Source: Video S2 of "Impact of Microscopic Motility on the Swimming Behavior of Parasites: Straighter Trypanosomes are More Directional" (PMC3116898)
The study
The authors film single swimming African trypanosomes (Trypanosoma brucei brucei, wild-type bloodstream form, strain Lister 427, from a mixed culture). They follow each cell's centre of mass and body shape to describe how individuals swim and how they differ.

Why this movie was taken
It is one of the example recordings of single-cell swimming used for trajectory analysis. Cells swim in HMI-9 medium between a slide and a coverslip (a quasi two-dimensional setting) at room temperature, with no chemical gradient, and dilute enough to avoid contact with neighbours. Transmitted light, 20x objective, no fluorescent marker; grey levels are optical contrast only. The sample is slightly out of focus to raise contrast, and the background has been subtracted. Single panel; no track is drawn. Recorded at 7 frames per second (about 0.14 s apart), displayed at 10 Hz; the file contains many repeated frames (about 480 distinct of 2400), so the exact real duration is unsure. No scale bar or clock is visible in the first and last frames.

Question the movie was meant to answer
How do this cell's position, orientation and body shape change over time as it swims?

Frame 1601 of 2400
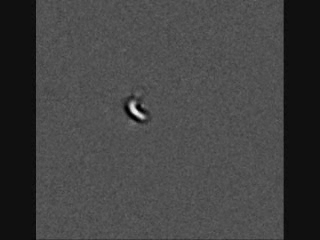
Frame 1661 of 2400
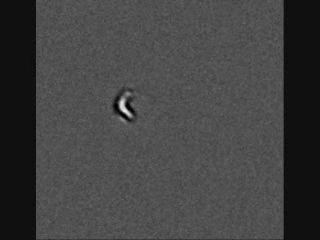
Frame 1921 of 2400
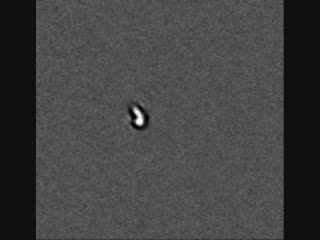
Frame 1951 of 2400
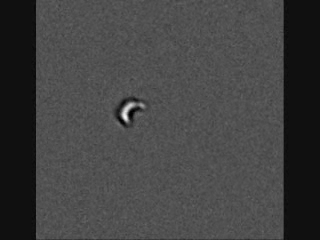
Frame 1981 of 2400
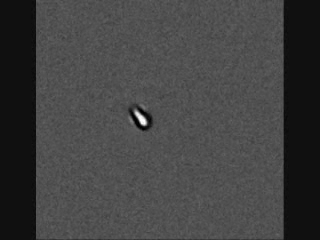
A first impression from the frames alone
Repeated one-way circling with the bend kept on one side. Seen: arch, C, U and L shapes recur in order as the body turns about seven times in one sense. The front turns toward the concavity, and during the long bout the centre traces loops about a quarter of a body length across. The opposite sense appears at 617-785 and 2325-2397, when the bend lies on the other side. Inference: the cell is swimming forward round its own arc, so part of its tumbling is closed-path swimming rather than random reorientation or stalled beating. Wave direction is not resolved.

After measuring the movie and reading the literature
A "tumbling" trypanosome swims in tight circles
One trypanosome filed as a random tumbler spends about a fifth of its film going round in tight, regular circles, and the way it turns follows which side its body is bent toward.

What cannot be shown comes first. At 7 frames per second the flagellar wave is not resolved, and which end is the flagellar tip rests on sight: automatic cues are at chance or weak, 65% of 68 frames. The case is one cell with one long bout.

What is seen is clear. Video S2 is the paper's example tumbler. Between frames 1574 and 2041 its direction of concavity, which needs no choice of ends, rotates clockwise through 6.9 turns, about 30 degrees per kept frame. All kept frames differ, and the step size fits the paper's 1/7 s displacement, so a turn probably lasts just under 2 s. In 617-785 and 2325-2397 the sense is opposite.

Is it travelling or spinning in place? Without assigning ends, the centroid revolves around a point on the concave side, and its tangential motion follows concavity rotation at rank r 0.50, or 0.39 with the long bout removed, well outside the shift null. With ends assigned, 16 of 18 sustained bends turn toward the concavity. That count ranges from 18/18 to 16/23 as end cues are weighted more, and is 13/19 with none. No part is pinned. Against the reading: the heaviest weighting erases net axis rotation, some long bends produce little turning, and in 617-785 centroid loops do not match the axis. Clean closed circles are thus claimed only for the long bout.

The other movies help in part. None of the three shows circling. But the persistent walker in S1, whose front is given by its travel, also turns toward its bend (r 0.58 smoothed), with bend side changing about every 10 kept frames, against a 136-frame run in the tumbler. One cell against one suggests, without establishing, that the modes differ in how long the bend stays on one side. The 3 s high-speed films are too short.

The paper reports none of this in text, six figures or supplement. It says tumblers lack defined orientation, shows them curled, and mentions a "fast rotation motion" once.

The nearest known work, PMC5308837, predicts that a curved cell that does not roll swims in futile circles. Tumbling is otherwise attributed to beat reversal (PMC3499580). So the kind is known in theory; what is left is one measured wild-type bloodstream case linking bend side to turning side. Forward tip-first swimming is the best reading, at about 70%; suspended rolling and any effect of the glass are inference. High-speed filming of a circling cell would decide.

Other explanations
1. Circling with the other end leading, or base-to-tip beating that reorients the cell (known tumbling mechanism, PMC3499580): about 20%. The label-free test shows travel along the arc but not which end leads. For it: weak end cues. Against: tip seen leading.
2. Rear-tethered whirling: about 4%. The rear moves most (8.6 px), mid-body least (5.9), and the centroid loops; the rear label shares the doubt above, but the other end (8.1 px) is not pinned either.
3. Drift or convection: under 2%. The sense reverses and follows bend side.
4. Rolling of a bent body in projection: under 2%. It would flip concavity by 180 deg, not carry axis and concavity through full turns.
5. Aliasing: about 2%. Steps are about 30 deg; 3% exceed 90.
6. A chance bout in a random turner: unlikely for the coupling (shift tests); the length of the single bout cannot be tested with one cell.

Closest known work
Nearest: PMC5308837 (passages opened): a curved cell without axial rotation follows a "futile circular" path; chiral rolling rescues direction. Same geometry; there it is theory and simulation with procyclic data, and it cautions that a tumbling cell may have another shape. Left as new: a measured bout in one wild-type bloodstream cell, with bend side tied to turning side.
PMC4752354 (passages opened): a forward-swimming trypanosome routed in a circle by blood cells; here no obstacle is visible.
PMC3499580 (passages opened): tumbling from random beat reversal.
PMC12136433 (passages opened): soft model cells become banana-shaped, helical path.
PMC3358310 (passages opened): run/tumble/switch by speed.
PMC6759355 (passages opened): T. carassii tumblers, whip-like turns, posterior anchoring; no bend-steered circling found in the passages.

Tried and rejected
End assignment by brightness and width (chance in the bout); no end cues at all (13/19); heavy cue weight (16/23, axis turns lost); automatic faint-tip detection (65% of 68; only -2.2 turns). Tip position relative to concavity, label-free, leans the expected way but weakly (63% in the bout v 32% in 617-785). Rear tether and 5-fold repeated frames tested and rejected. Wave direction could not be read from S3/S4 frame sheets and would in any case concern other cells. Frequency among tumblers cannot be tested: only one tumbler was filmed at 7 Hz.

